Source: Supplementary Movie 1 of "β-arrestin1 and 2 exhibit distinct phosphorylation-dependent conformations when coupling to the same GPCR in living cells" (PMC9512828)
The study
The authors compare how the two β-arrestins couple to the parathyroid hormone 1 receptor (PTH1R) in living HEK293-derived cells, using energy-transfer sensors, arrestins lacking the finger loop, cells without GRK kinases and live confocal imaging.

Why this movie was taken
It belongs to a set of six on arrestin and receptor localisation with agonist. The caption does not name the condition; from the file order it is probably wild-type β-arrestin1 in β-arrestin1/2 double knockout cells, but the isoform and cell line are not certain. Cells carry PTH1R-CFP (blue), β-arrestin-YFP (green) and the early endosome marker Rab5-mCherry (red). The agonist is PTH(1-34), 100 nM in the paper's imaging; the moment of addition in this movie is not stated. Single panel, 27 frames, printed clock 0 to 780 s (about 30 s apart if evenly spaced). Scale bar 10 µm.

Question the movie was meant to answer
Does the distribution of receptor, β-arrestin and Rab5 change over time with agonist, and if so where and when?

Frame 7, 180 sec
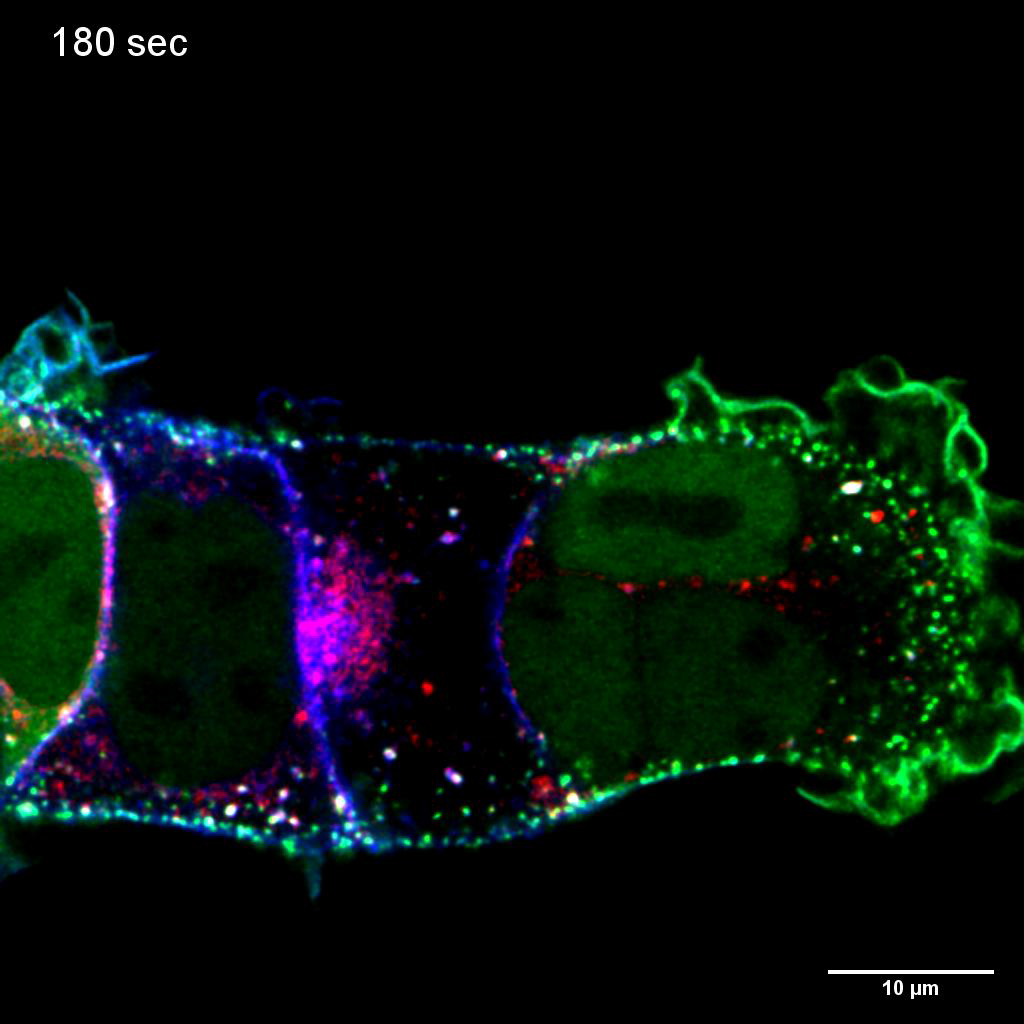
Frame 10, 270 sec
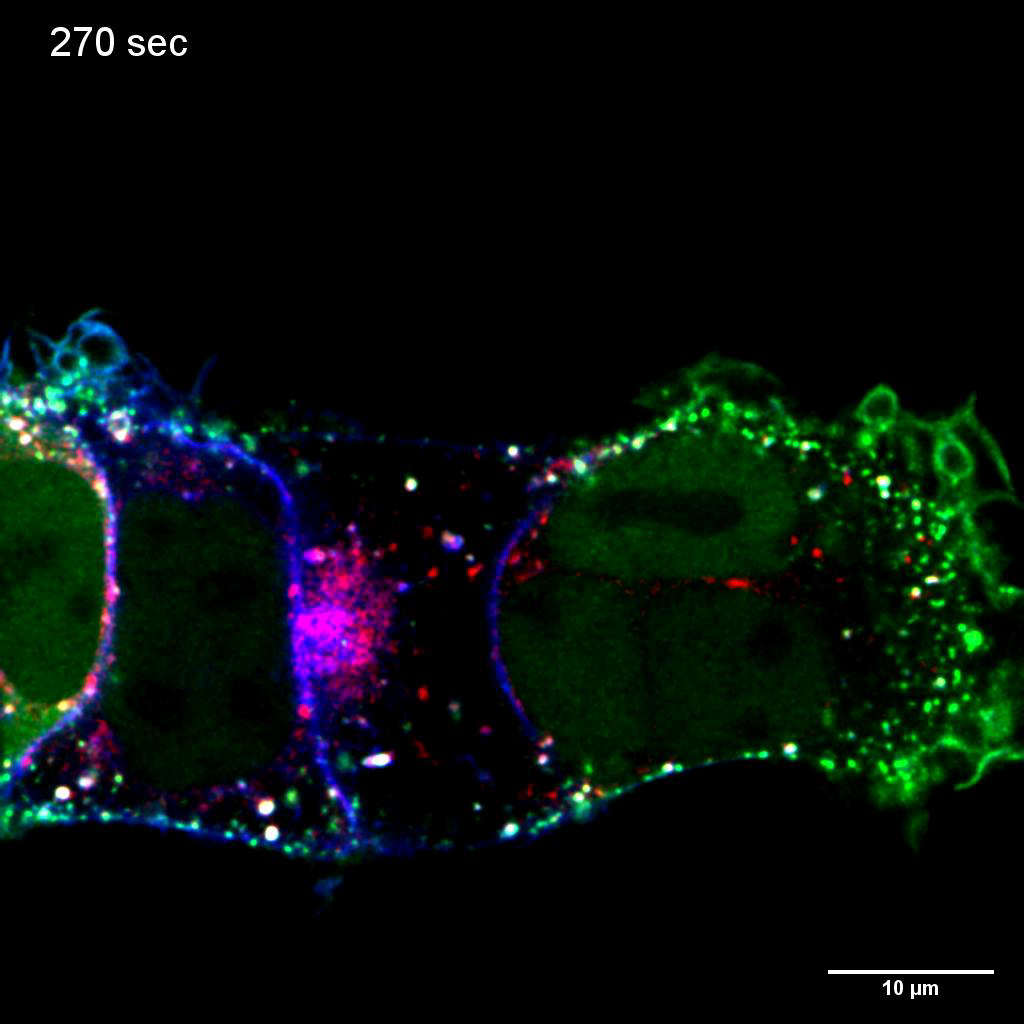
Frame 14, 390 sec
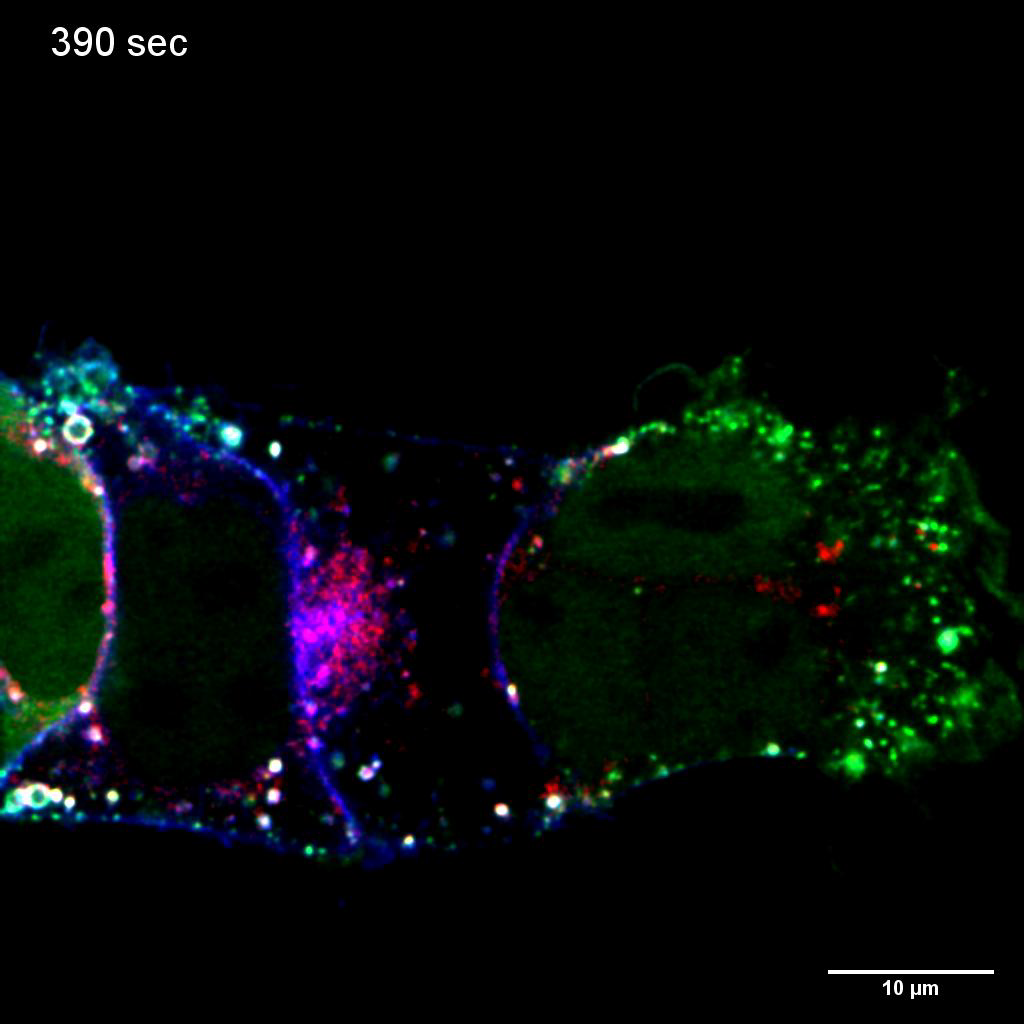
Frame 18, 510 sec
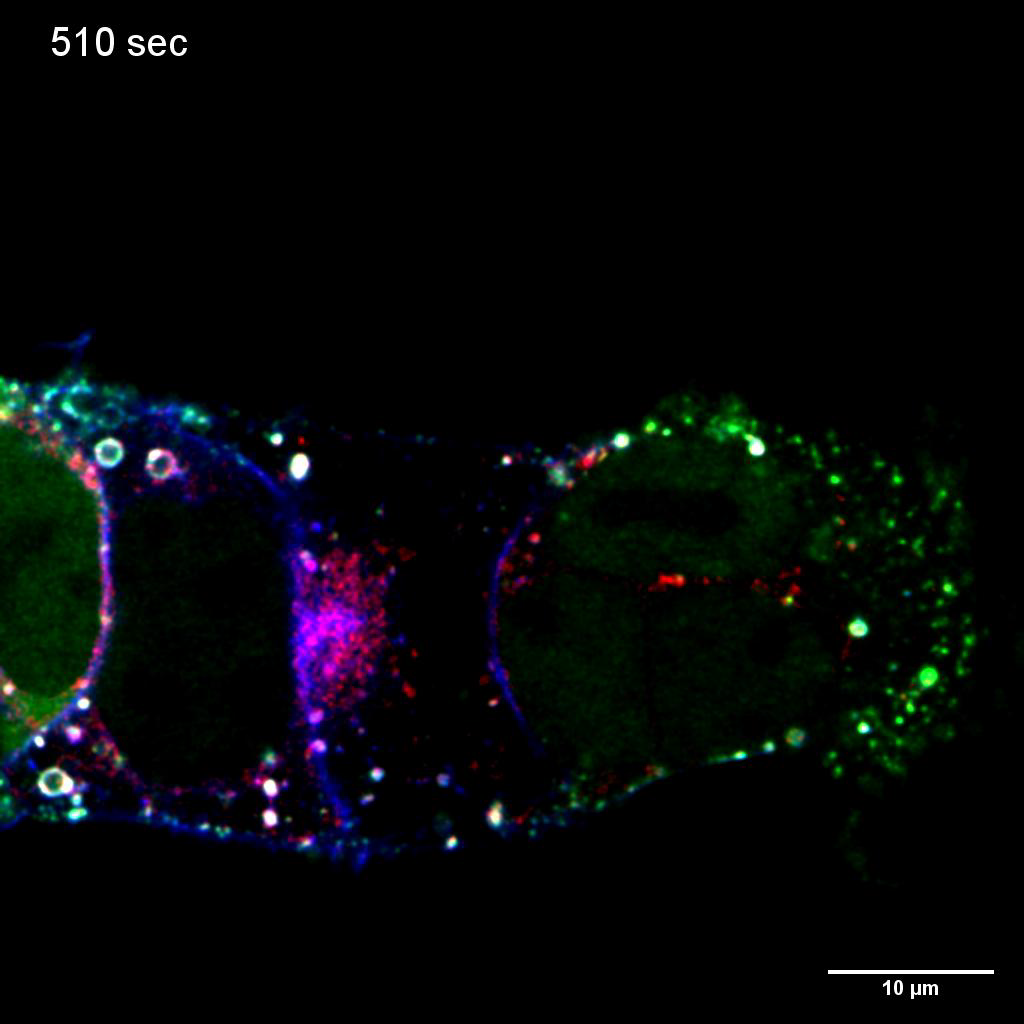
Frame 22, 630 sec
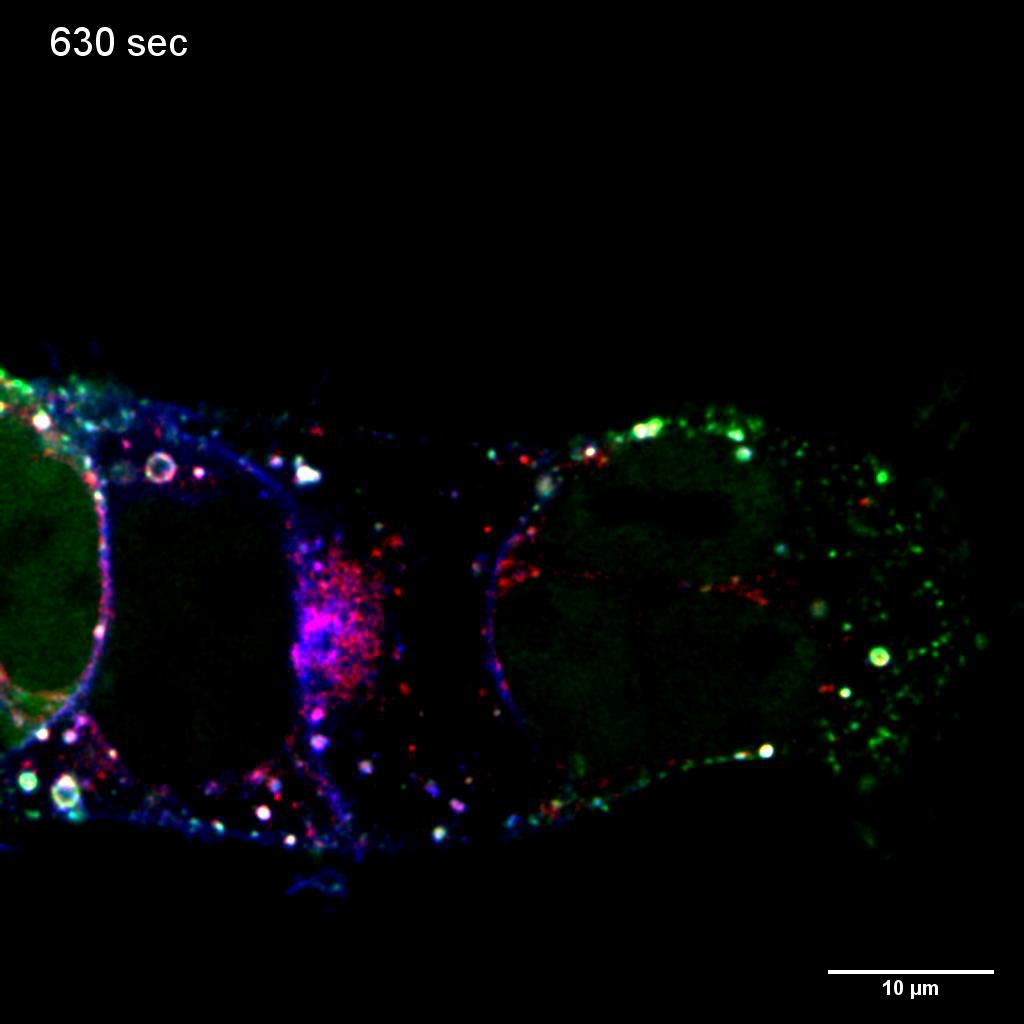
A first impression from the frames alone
Looping surface folds may close into large arrestin-rich vacuoles that gain Rab5 minutes later. At 180-300 s the arrestin-rich folds form closed-looking loops. Large arrestin bodies with little Rab5 appear just inside this region from about 270-300 s as the folds shrink, then gain Rab5 from about 420 s. They are far larger than the small puncta and mature on a different schedule. This fits a second entry route, ruffle closure or macropinocytosis, beside presumed coated-pit uptake. No closure is directly resolved; fusion of many small vesicles remains possible.

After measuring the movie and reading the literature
Surface ruffles may become large arrestin-filled vacuoles
In one cell, three large arrestin-rich bodies appeared under collapsing surface folds, almost free of the endosome marker Rab5, and gained it one to three minutes later; they may be gulps of membrane closed off from the folds, but no fold was seen sealing into a body.

The tests that would decide this, a fluid dye, fast stacks and inhibitors, cannot be run on these movies, and none of four closed-looking loops was followed into a body. What follows concerns three bodies in one cell.

At the free edge of the end cell, arrestin-coated ruffles grow after the clock starts and curl into loops between 120 and 270 s. Large round arrestin bodies, 1.2-1.4 µm against 0.3-0.5 µm for puncta, then appear beneath them. In 3 of 3 that could be followed from birth, Rab5 was nearly absent at first (red/green 0.02-0.03) and reached 0.40-0.69 later, each on its own clock. Rab5 begins to show one to three minutes after birth. The rise is uneven. Small puncta keep a median near 0.1, so it is not a drift in display.

The place of birth fits ruffle closure in 2 of 3: B and C condense in the remains of ruffles that had curled, with roughly level local green while the core brightens. A forms at the ruffled edge without a visible loop, fills within 60-90 s, then holds its size; but the region round it also gains green, so it may have been fed by vesicles or from another plane.

Several results narrow the claim. Rab5-poor birth is not general: 8 of 15 other end-cell detections, and 26 of 28 in neighbouring cells, already carry Rab5 when first detected. In a neighbour, several bodies gather and merge into one ring, so fusion does make large vacuoles here. The two best loops simply fade.

Among the other five movies, only Movie 4, probably wild-type β-arrestin2, has large arrestin bodies, with few visible loops and little Rab5 in that cell. Movie 2 ruffles modestly without them; Movies 3, 5 and 6 hardly ruffle and say little. The full sequence repeats in none.

I put macropinocytosis-like uptake at about 48% for these bodies and vesicle fusion at about 37%. The mechanism is inference throughout.

The paper shows such Rab5-positive compartments at 15 min and plots receptor-arrestin co-localisation over time, and reports bulk endosome delivery about 100 s after membrane redistribution. I found nothing there on ruffles or macropinosomes. The nearest paper opened shows ~1 µm macropinocytic vesicles marked before RAB5A in HEK293T cells; ruffle sealing itself is established. Only the cargo, arrestin-bound PTH1R, would be new.

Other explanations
1. Fusion or clustering of small arrestin vesicles, about 37%. FOR: puncta crowd the birth sites; in the lower-left cell several bodies gather and merge into one ring at 360-450 s; most large bodies are Rab5-positive when first seen; Movie 4 bodies with few loops. A's mass is only about ten puncta and its surroundings gain green as it grows, which rapid fusion could supply. AGAINST: for A, B, C Rab5 is near zero at birth, and A stays level for 120 s afterwards among many puncta.
2. Ruffle or bleb seen end-on drifting through the plane, about 8%. FOR: each body begins as haze, and the green rising around A could be out-of-plane material entering. AGAINST: bodies stay compact, move inward and gain Rab5.
3. Existing endosomes moving into focus, about 5%. AGAINST: Rab5-poor at first sight. Fusion with such endosomes may still cause the later gain, as CFP and mCherry rise together.
4. Display artefact (clipping, bleaching) as the whole cause, about 2%: absolute red rises (A: 3 to 133) while the puncta ratio is flat.

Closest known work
Nearest opened: PMC8236918 (passages). CYRI-A marks macropinocytic cups/vesicles of about 1 µm before RAB5A in HEK293T and COS-7. Same: HEK-derived cells, size, Rab5 second. Differs: cargo studied is integrin α5β1, dextran verified; no receptor-arrestin cargo in the passages read.
PMC8355319 (passages): colliding and rolling ruffles seal into macropinosomes in macrophages. Same: geometry. Differs: sealing resolved in 3D; no arrestin.
PMC4179697 (passages): review, Rab5 on cups and nascent macropinosomes.
PMC9512828 (source, passages and figures).
Abstract only: PMC4823870 (CaSR, a GPCR, signals macropinocytosis); PMC9681205 (modes of GPCR-triggered β-arrestin endocytosis).
Left as new, if true: arrestin-bound PTH1R as macropinosome cargo. Ten title/abstract searches of open papers found no such report, which does not show that none exists.

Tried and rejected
Brightest-blob tracking lost A after 420 s, B after 450 s and stopped on C; replaced by hand-seeded, centroid-refined positions. Candidate D (top edge) rejected, identity unstable. Descent of the two top loops into bodies rejected: they fade. Detector across movies: mean green bodies per frame (frames 10-27) 4.7 in Movie 1, 4.4 in Movie 4, 0.00-0.22 in Movies 2, 3, 5, 6; synthetic discs recovered 12, 17, 18, 10, 13, 11 of 20 in Movies 1-6, so detection is only moderate, yet no better in the positive movies. Large red or blue objects do occur in the negatives (Movie 5: 1.8 and 1.3 per frame). "All large bodies start Rab5-poor" was tested and failed. My earlier statement that A, B and C all arose from seen curls was too wide: B and C only. The earlier argument that fusion is disfavoured by non-stepwise growth rests on A alone and is weakened by a check.

